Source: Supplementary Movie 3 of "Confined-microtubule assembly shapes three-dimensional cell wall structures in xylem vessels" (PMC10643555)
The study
The authors study the plant microtubule-associated proteins MAP70-5 and MAP70-1 and their role in forming the cell wall arches over pits in Arabidopsis metaxylem vessels, using mutants, live imaging and assays with purified proteins.

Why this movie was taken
To look at what MAP70-5 does to microtubules in living cells outside the xylem. Leaf epidermal cells of Nicotiana benthamiana transiently express GFP-MAP70-5 from an estrogen-inducible promoter (pLexA), together with the tubulin marker tagRFP-TUB6 (pUBQ10), which labels microtubules. The movie shows the microtubule marker as a single greyscale panel; the GFP-MAP70-5 signal is not shown separately. Images were taken every 15 min; the 12 frames span about 165 min. No clock is printed, and the time between estrogen treatment and the first frame is not stated. There is no control panel in this movie. Scale bar 10 µm.

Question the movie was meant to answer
Does the arrangement or shape of cortical microtubules change over time in leaf epidermal cells expressing GFP-MAP70-5, and if so, how?

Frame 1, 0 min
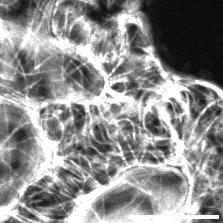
These leaf epidermal cells carry a cortical array: microtubules held just under the plasma membrane, growing and shrinking at their ends, where they help guide cellulose deposition. Tubulin dimers move between these polymers and a soluble cytoplasmic pool, and tagRFP-TUB6 reports both. In other work, interphase cortical microtubules in such cells mostly run fairly straight, because they are stiff and anchored to the membrane. MAP70-5 normally acts in xylem, where wall arches form over pits; here it is induced in cells that build no such walls, to test whether it can reshape an ordinary array.

The array is already a mixture. The central cell holds a dense mesh in which many microtubules, probably bundled, bend around micrometre-scale gaps, some nearly closing into loops, while toward its lower-left end they run closer to parallel. Neighbouring cells show sparser, straighter, crossing filaments over a diffuse haze, probably soluble tubulin or cortex out of focus. The saturated cell margins hide individual polymers.

The curvature may mean that MAP70-5 is already acting, but the time since estrogen is unknown and no control is shown. Filaments deflected around organelles, which would exclude cytoplasmic tubulin, could also look like rings. Loops that persist, tighten or multiply at the cortex would favour real microtubule bending.

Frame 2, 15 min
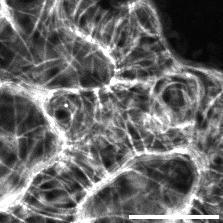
The central cell's array now includes microtubules curving together around common centres. At its upper right, several nested arcs surround a tubulin-poor core, making a whorl roughly 5 µm across where there were coarser loops before. A smaller set curves around a dark spot in the upper-left corner. Cortical microtubules usually turn over within minutes, so 15 min is long enough to rebuild much of an array, and individual filaments cannot be matched between the frames. MAP70-5 may be making microtubules easier to bend, with bundling then holding new polymers along the same curve.

The effect is not uniform: the lower-left end stays nearly parallel, and neighbouring cells keep straight, crossing filaments, perhaps because they express less GFP-MAP70-5, which is not shown. The focal plane also seems to have shifted, clearing the haze, so the whorls may have been partly present already. The dark cores still allow microtubules wrapping around an organelle.

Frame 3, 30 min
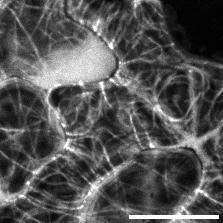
The ring in the central cell persists and becomes better defined, which suggests that microtubules there are being gathered onto a shared curved path. The nested arcs at its upper right have given way to a clearer loop about 4-5 µm across, with a thick lower-left rim and a more open core. In the upper-left lobe, the small whorl around the dark spot is gone and a broader curved band now bounds the array. Dynamic polymers could hold such a curve if new microtubules grow along existing bundles, perhaps with MAP70-5 easing their bending. Faint filaments inside the core weaken the wrapped-organelle explanation without excluding it.

The neighbouring cell's lobe has filled with smooth tubulin signal. This is probably soluble tubulin in thick cytoplasm that streamed in or came into focus, rather than mass depolymerisation, since filaments remain alongside it. Wall lines now show as dark gaps, so the focal plane probably shifted, and some of the sharpening may be optical.

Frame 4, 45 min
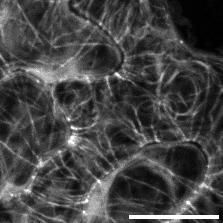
The central cell keeps its ring while the microtubules composing it are rearranged. The heavy lower-left rim of 30 min has loosened into finer strands, while arcs on the right and lower sides now run concentrically around the core, with a wider arc outside them. Since the ring stays in about the same place as its parts change, it is probably a maintained curved arrangement that growing microtubules rejoin. Short filaments crossing the core further weaken the wrapped-organelle idea. Beside the ring, toward the upper wall, faint arcs have drawn together into a second, nearly closed loop about 2 µm wide. In the upper-left lobe, the curved band along its lower edge also persists, with irregular, bent filaments above it.

The neighbouring cell's lobe has lost most of its smooth tubulin signal, and long straight filaments now show there and nearby. This fits cytoplasm moving away or leaving focus better than a wave of polymerisation. The lower-right neighbour gains a broad, hazy curved band, probably a cytoplasmic strand beside the vacuole, so it should not be counted as a microtubule ring.

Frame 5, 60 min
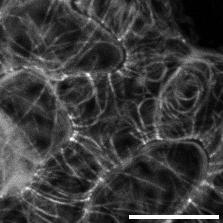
Curvature is tightening in the central cell. Its ring has become a multi-turn whorl, with arcs now nested inside the formerly open core down to about 2-3 µm across and a longer loop enclosing them that reaches the lower wall. Filling of the core argues further against microtubules simply wrapping one large organelle. Beside the whorl, the loop about 2 µm wide that had closed by 45 min stays in place, and a hook-shaped arch has appeared below it where straighter filaments lay. Persistence of one loop and addition of another curve is what real bending would predict, probably as microtubules grow, bend and bundle along one another with MAP70-5 present, though no control shows that MAP70-5 is the cause.

The lower-left end is still roughly parallel. A bundle there bows by about 1 µm over 6 µm from wall to wall, as it did at 30-45 min, so curvature is not spreading into this end. Neighbours keep mostly straight filaments. The hazy band in the lower-right neighbour has gone and smooth signal now fills part of the left one, as expected if cytoplasm is moving or entering and leaving focus.

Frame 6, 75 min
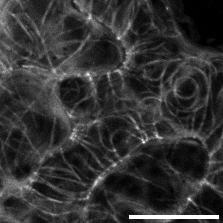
The central cell's whorl is becoming more circular: its uneven, elongated arcs are now closer to concentric rings, with a complete inner ring about 2.4 µm wide inside an outer one of roughly 5 µm. Microtubules this tightly curved, held in place while their arrangement changes, suggest bending that the array actively maintains, probably by bundling along existing curves. The inner core is dark again, so a small organelle there cannot be ruled out, but it would not easily explain the spaced outer rings.

Other loops turn over. The small ring beside the whorl keeps its place but has become irregular and flat-topped, the hook-shaped arch has given way to a hazier, nearly closed ring, and new nested arcs curve near the lower wall, beneath a thin arch. In the upper-left lobe, the large loop is lost and short curled filaments remain. The lower-left end differs: a bundle there keeps the same shallow bow, about 1 µm deep, so the array there is holding its shape rather than curling.

The left neighbour's haze has thinned, revealing mostly straight, crossing microtubules.

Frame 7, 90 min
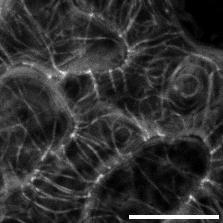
The central cell now closes another tight ring. Near its lower wall, the open nested arcs of 75 min have become a nearly complete circle about 2 µm wide, with a longer filament curving past its left side. Because open arcs preceded the ring, it was probably assembled as microtubules grew along curves already present, perhaps with MAP70-5 easing the bend. Its dark core still allows a small organelle as a guide. Over it, the thin arch of 75 min has strengthened into a curve spanning about 8 µm between two walls, its right side running along a smooth band that is probably cytoplasm.

The first whorl keeps its inner ring at about 2.4 µm, with faint signal inside, while its outer turns become hazy and patchy and a nearly straight bundle runs along its right side. Tight curvature therefore seems to outlast the wider loops, though a focus shift may exaggerate their loss. Beside the whorl, the upper loop has broken into hooked arcs and the lower has thinned to a faint circle, and the upper-left lobe has lost its curled filaments, so not every loop is stable.

The lower-left bundles keep their shallow bow and stay aligned, and neighbours remain mostly straight.

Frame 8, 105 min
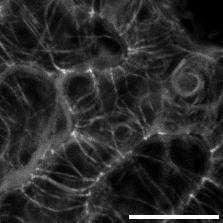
The central cell is condensing its first whorl around one compact, heavily bundled ring. The wide outer turns and the straight bundle on their right are mostly gone. The inner ring keeps its place and its centreline diameter of about 2.4 µm, but its rim has become thicker and brighter relative to the cell around it, especially along its lower and right sides, so its outer edge is now about 3 µm across. Microtubules are therefore probably being added to a track that already exists. A nearly straight bundle that has flanked the whorl's upper-left side since 45-60 min now joins the ring like a tail, which suggests that microtubules enter from outside and bend along it. This supports the earlier view that tight curves outlast wide ones, probably because bundling stabilises them, perhaps with MAP70-5 as the cross-linker.

The ring near the lower wall persists at about 2 µm, less evenly circular, while the long arch over it has broken up. A fainter loop of roughly 2.5 µm now shows near the upper wall, where there were short hooks, so rings still form as others disperse. The lower-left bundles stay aligned, with their bow unchanged.

In the left neighbour, a smooth, forked band now runs along the margin, probably cytoplasm streaming beside the vacuole rather than a microtubule structure.

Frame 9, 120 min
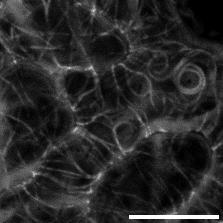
The central cell now shows four loops together, the clearest sign so far that curvature is multiplying within its array. The first ring stays in place, its inner track still about 2.4 µm wide, but its thick rim resolves into at least two concentric strands, with an outer edge of 3-3.5 µm and the bundle still curving into its left side. Beside it a ring about 2 µm wide has re-formed at the site that held a loop at 45-75 min and had none at 105 min, its lower arc sweeping toward that bundle. Rebuilding at the same spot suggests a local cue, perhaps leftover curved microtubules or a fixed structure beneath. Microtubules probably grow along shared curved tracks linking neighbouring loops, perhaps with MAP70-5 bundling them. The loop near the upper wall is sharper and is now flanked by a long hooked filament.

The ring near the lower wall has been replaced by a wider, teardrop-shaped loop, roughly 3 µm across. Its straighter left side lies where a filament flanked the ring at 90-105 min, so that filament probably became part of the loop. So tight curves do not always outlast wide ones, as I suggested earlier.

The left neighbour's forked band has gone, and a smooth band lies along the central cell's lower wall, supporting moving cytoplasm. Neighbours and the lower-left bundles still lack rings.

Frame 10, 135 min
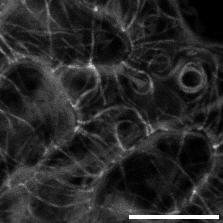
The central cell is now keeping its loops rather than replacing them: all four from 120 min remain in place, the first interval in which the whole set survives. The first ring still has a concentric rim about 3 µm across at its outer edge and the same curved bundle at its left, but its core has cleared. Microtubules there are probably confined to bundled tracks along the rim, although the empty core leaves room for an organelle.

Curvature is also returning to longer bundles. A wavy bundle from the left margin and a straighter one near the lower wall rejoin as one continuous arch, roughly 8 µm in span, over the teardrop-shaped loop, along the path an arch took at 90 min before it broke up. Growing ends probably met and bundled along a shared path, perhaps cross-linked by MAP70-5. The loop near the upper wall has become a teardrop entered by a broad, textureless strand. That strand continues from a smooth band along the upper wall, so it is more likely cytoplasm than a microtubule bundle. The small ring beside the first one keeps its outline.

Smooth signal also returns to the left neighbour and leaves the central cell's lower wall, consistent with shifting cytoplasm. Neighbours remain mostly straight.

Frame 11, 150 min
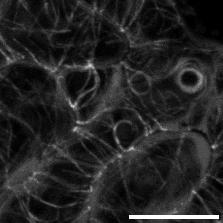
The central cell is reinforcing some loops and losing others, so the stability of the whole set at 135 min was brief. The first ring's separate strands have merged into one thick, even rim around a dark core, still about 3 µm across at its outer edge, probably through tighter bundling. Its inner track has stayed near 2.4 µm wide since 75 min, making it the longest-lived ring. The loop near the upper wall has rounded from a narrow teardrop into a thin, nearly complete circle about 2.2-2.4 µm wide. The smooth strand in its core is gone, and a broad smooth patch now lies between it and the upper-left lobe, as moving cytoplasm would do.

The faint ring between them has mostly dispersed, but its lower arc survives and still curves into the first ring, supporting the idea of shared tracks. The teardrop loop has opened on its right, although its left side bows more. Faint nested arcs have appeared below the first ring, where few filaments showed before. Such selective survival fits dynamic polymers retained where bundling is strongest, perhaps by MAP70-5.

The long arch persists, while neighbours and most lower-left bundles still form no rings.

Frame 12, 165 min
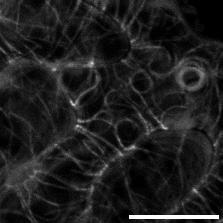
The central cell is curling microtubules again at a site that had lost its ring. At its upper wall, a bundle now leaves almost straight, then bends into a hook about 2.5 µm wide where the ring beside the first one dispersed at 150 min. Its open turn nearly meets the curved bundle that feeds the first ring. The loop near that wall persists as an oval of about 2.2 µm, its left side now continuing as a long, straight bundle to the lower wall, like a lasso. Both fit microtubules growing straight, then bending and bundling along a curve, perhaps with MAP70-5 easing the bend, though the order of growth is not seen.

The first ring keeps its thick rim, about 3 µm across at its outer edge, and is as bright as ever against the cell around it. Separate outer turns show again and faint signal crosses its core, so the clean merging at 150 min was temporary or partly a focus effect. The teardrop loop has largely reclosed, while the long arch has lost its middle and a new small hook curls above it.

Over 165 min, rings became more numerous while individual loops turned over, several returning to the same places. Neighbours remain mostly straight, but without a control or the GFP signal, MAP70-5's role remains an inference.

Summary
Cortical microtubules grow and shrink beneath the plasma membrane, and a straight array normally reflects their stiffness and membrane attachment. In the central cell, this array was already bent and mesh-like at 0 min, with some near-loops. By 15–45 min microtubules followed shared curved paths about 4–5 µm across, with a second loop of about 2 µm beside them at 45 min, and at 60–75 min the large loop became a whorl of nested, more circular arcs. Its inner ring, about 2.4 µm wide at its centreline by 75 min, kept that size and place to 165 min. From 105 min its rim became thicker and brighter against the cell around it, reaching an outer width of about 3 µm, as the wider turns thinned out. Other loops, about 2–3 µm wide, appeared, opened and reclosed, some at the same sites. Four coexisted at 120–135 min, and hooks and lasso-like bundles were present at 165 min.

Individual polymers cannot be followed at 15 min intervals, so the ring is best read as a maintained arrangement that growing microtubules probably rejoin, with bundling holding the curve. The central cell's narrow lower-left end stayed aligned, and a bundle traced there kept a steady bow of about 1 µm from 30 to 105 min. Neighbours stayed mostly straight. Focus shifts, sample drift and steady dimming, possibly bleaching, make the first frames hard to compare with later ones.

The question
Yes, the arrangement and shape change: in the central cell, an irregular, partly curved mesh gives way to discrete rings, hooks and curved bundles. The movie shows this change clearly, especially at 75, 120 and 165 min, but only partly answers what MAP70-5 does. Rings did not simply accumulate, since several were lost or reshaped, and curvature was already present at 0 min. The result fits MAP70-5 easing bending and perhaps promoting bundling. The study's assay movies with labelled microtubules point the same way: in buffer with GFP-MAP70-5, microtubules show somewhat more tight bends and clearly thicker cables than in control buffer, although a few loops occur in the control too. At low microtubule concentration with GFP-MAP70-5, a filament also closes into a ring about 8 µm wide, with no cell organelle to wrap. Work on lateral roots likewise proposes bundling by MAP70-5 as a plausible mechanism (PMC8827652). In these leaf cells, with no control, no visible GFP signal and an unknown induction time, the movie cannot assign the cause or separate the two actions. Wrapping around organelles is not fully excluded.

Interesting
1. Rings form in only part of the field. They occupy the broad part of the central cell, while its narrow end keeps microtubules running wall to wall. Closely spaced walls may constrain bending there, and neighbours may express less MAP70-5. The pattern is clear; its cause is uncertain. Test: compare ring number with GFP level and local cell width across many cells.

2. The first ring keeps its place and inner width while its rim thickens, and a neighbouring loop disappears and returns at one spot. Rings may be self-templating, with new polymers joining old bundles, or they may surround a fixed structure. Persistence is fairly sure; the mechanism is not. Test: bleach part of the ring, track plus ends with an EB1 marker every few seconds, and co-image organelles.

3. Some loops have straight tails reaching bright spots at cell edges, as in the lasso at 165 min. Edges may nucleate or anchor microtubules that later curl, or bundles may simply turn downward there. Moderately sure of the connection, unsure of polarity. Test: image γ-tubulin complexes and EB1 in z-stacks.

